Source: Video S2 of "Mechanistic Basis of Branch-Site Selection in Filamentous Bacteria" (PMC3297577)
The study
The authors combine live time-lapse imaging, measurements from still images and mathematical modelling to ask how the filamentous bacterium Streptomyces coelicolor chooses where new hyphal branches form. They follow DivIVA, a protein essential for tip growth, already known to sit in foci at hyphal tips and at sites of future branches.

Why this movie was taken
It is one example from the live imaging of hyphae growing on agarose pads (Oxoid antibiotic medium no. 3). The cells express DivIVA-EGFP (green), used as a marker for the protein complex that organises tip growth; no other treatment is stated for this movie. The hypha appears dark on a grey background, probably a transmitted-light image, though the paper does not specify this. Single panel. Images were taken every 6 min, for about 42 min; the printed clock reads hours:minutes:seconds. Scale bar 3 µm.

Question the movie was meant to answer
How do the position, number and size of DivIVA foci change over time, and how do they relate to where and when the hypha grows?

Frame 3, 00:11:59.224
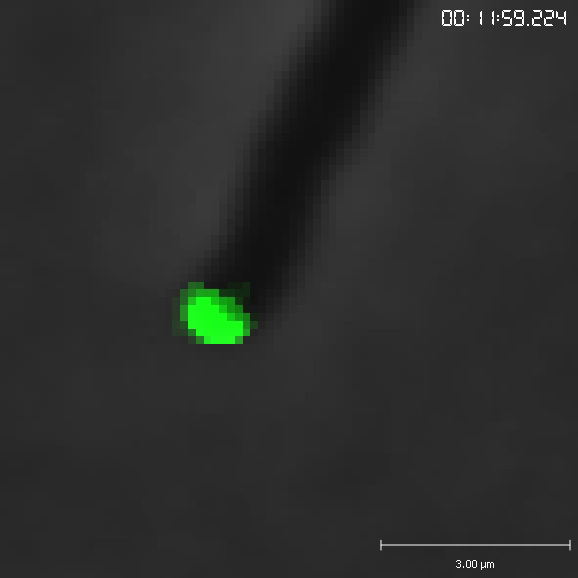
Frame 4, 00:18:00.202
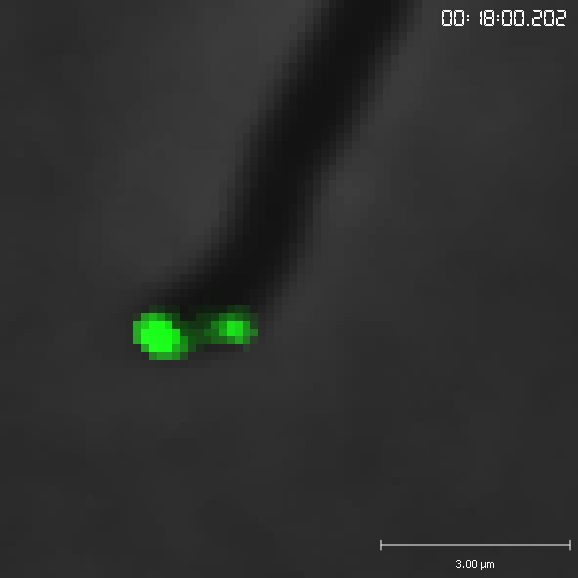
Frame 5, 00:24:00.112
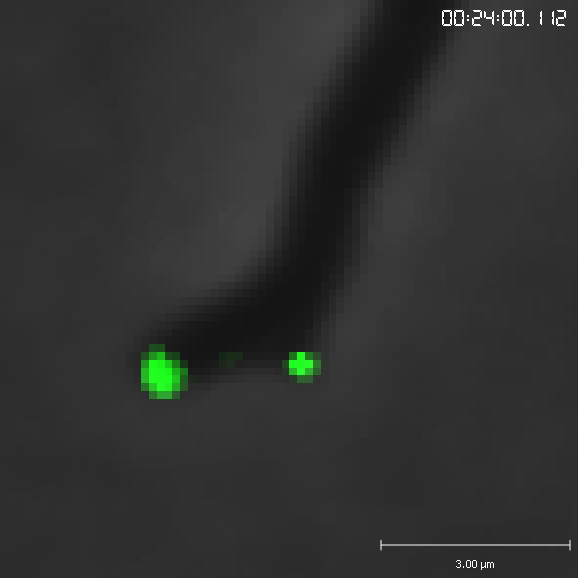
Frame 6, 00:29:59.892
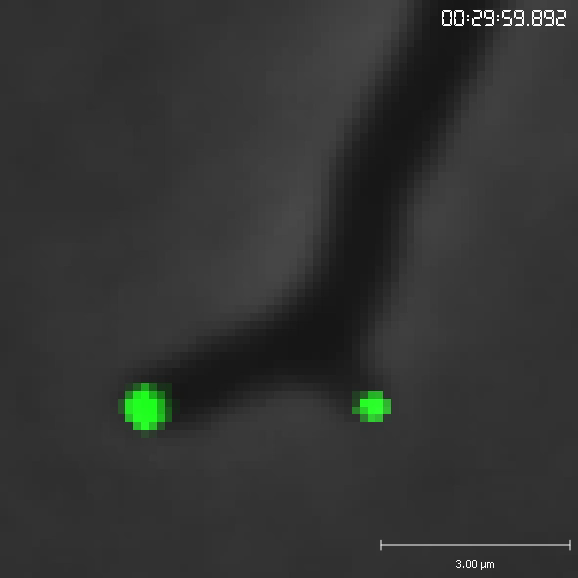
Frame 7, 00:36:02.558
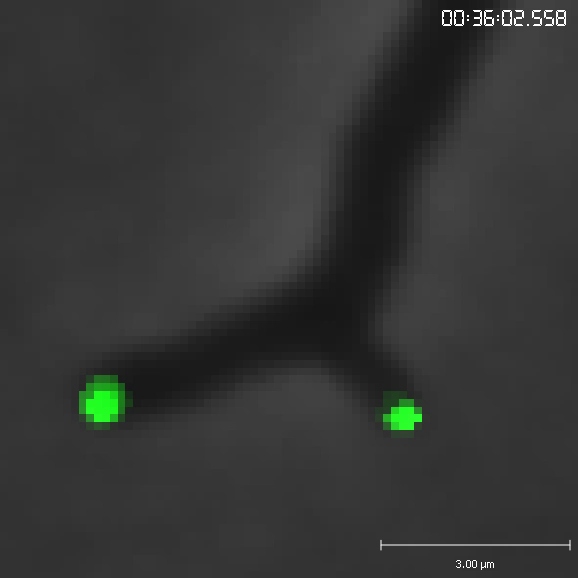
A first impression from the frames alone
The branch looks like a forking of the tip: both arms diverge from the parent axis at similar angles. Seen: by the last frame the main arm and the branch leave the nearby parent segment on opposite sides at roughly similar angles, each about 50 to 60 degrees by eye, making a near-symmetric Y. The branch starts only about 1 µm behind the apex, within minutes of the split. Known: a lateral branch usually leaves a straight hypha that keeps its course. Inference: the early turn may be the first half of a tip bifurcation, in which one DivIVA cap resolves into two poles that both leave the old axis. The wall under the daughter would then still be young and soft, which could explain the short lag before outgrowth. Subsequent bending at the junction could also produce the symmetry.

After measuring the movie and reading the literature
Even Y comes from branching at a bend
A growing bacterial filament makes a nearly even Y, but the one other movie shows a late, ordinary side branch whose arms open by the same angle, so the shape alone is no sign that the tip divided in two and fits a branch growing straight out from the outside of a bend.

What could not be tested comes first: the split happens in an unsampled six-minute gap and no wall label was used, so whether the tip truly forked, and whether the wall under the daughter was soft, stay open.

The geometry is there, in one event. In the last frame the main arm leaves the parent at 51-64° and the daughter at 56-59° on the other side. Near-equality is firm only in the last two frames; in the first two with a branch the difference ranges from -15° to 29° with the fit window. The tip had turned about 22° by 12 min and 30-45° by 18 min, before outgrowth, so later bending is not the main cause.

Does the Y mean a fork? The comparison is the paper's only other movie. In Video S1 the hypha bends by about 40°, and a small focus stays on the outside of the bend and grows out only at 42-48 min, when the tip is about 6 µm away: a lateral branch by any definition. Yet its arms open by 116° (113-122), against 114° (110-122) in the main movie, and its daughter site too lay just inside the rim of an earlier cap, 0.10 µm against 0.09 µm. Neither feature therefore marks a fork. In both events, 2 of 2, the daughter leaves close to a right angle to the middle of the bend, 86° and 96°, in keeping with the 84 ± 23° used for this species elsewhere. A perpendicular branch on a bend near 60° gives an even Y; on a 40° bend, an uneven one, as seen.

Some measurements go the other way. Only the main movie has near-equal deflections. The first outgrowth frame gives a broad 66-90° to the bend. One of two alignments shows a short main-tip step at the split (0.62 µm), where the other shows none (0.90 µm). One later turn in S1 carries no branch, but it was watched for only about 20 min.

The source paper supplies most of the pieces: its Figure 3 is this movie, its text explains the short delay by a large starting focus, its Figure 4 shows the near-zero peak, and its full model splits foci at curved tips, mostly on the outer side. It does not measure angles or discuss forking in what I read. What is left as new is small: two measured events, both picked as illustrations, which cannot give a frequency or speak for other hyphae. I put an outer-side, roughly perpendicular branch at a bend at about 70%, and a true fork at about 22%.

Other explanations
A. True apical bifurcation, one cap resolving into two poles that both leave the old axis (about 22%). For: both arms deflect 50-60° in S2; the daughter takes a large share of the signal (about 29% of displayed green at 18 min, a check, with the main focus clipped); outgrowth within 6-12 min of the split; possible short main-tip step at the split in one of two alignments (0.62 µm). Against: the other alignment shows no slowing (0.90 µm); the daughter is slower; opening angle and former-cap site are shared with the late branch in S1. Not excluded, because the split falls in one unsampled 6-min gap.
B. Later bending at the junction made the symmetry (about 5% as main cause). Against: a 30-45° turn by 18 min, before outgrowth. A small later contribution of about 5-10° is possible.
C. Artefact of drift or of the parent segment chosen (about 3%). The field drifts by up to about 2 µm; angles are measured within single frames, and the opening angle needs no parent fit.
D. Young, plastic wall explains the short lag: untested, no wall label. In both events the site had been under the cap, so apical origin alone does not give early outgrowth; high initial DivIVA is sufficient, and age and amount cannot be separated here.

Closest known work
PMC3297577 (source, opened) is nearest: same event, focus split, near-zero tip-to-branch distance, outer-side preference and curvature-gated splitting. Left as new: only the measured angles of two events and the comparison showing that the Y opening does not depend on early outgrowth.
PMC3575473 (opened, passages read): S. coelicolor branching angle 84 ± 23°, from a bimodal distribution; same perpendicular tendency, but no bends or near-tip events in those passages.
PMC9296542 (Podospora anserina, abstract opening only): angular distribution of apical branching in a fungus.
PMC6727546 and PMC13432765 (opened and searched for apical or forked branching and angles): no match.
Hempel et al. 2008, which I take to be the paper's reference 10 on outer-side branching, was not found by search; two ids tried from memory were not in the open collection, so prior reports of near-tip forks there are unchecked.

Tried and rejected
Later bending as the main cause of symmetry (the turn precedes outgrowth). Drift as the cause (alignments with and without rotation differ by up to 11° in heading). Main-tip slowing at the split as a test of forking: inconclusive, 0.90 µm with rotation but 0.62 µm without. Former-cap position of the daughter site as evidence for a fork: rejected, S1 shows the same. A ~115° opening as a mark of a fork: rejected, S1 shows the same. One registration run timed out after one overlay, replaced by a check. The S1 alignment slips by up to about 0.5 µm along the nearly straight parent, so its late daughter positions were used only for order and rough distance. Correction to my first version: the S1 tip is about 6 µm away at outgrowth, not 4-5 µm.

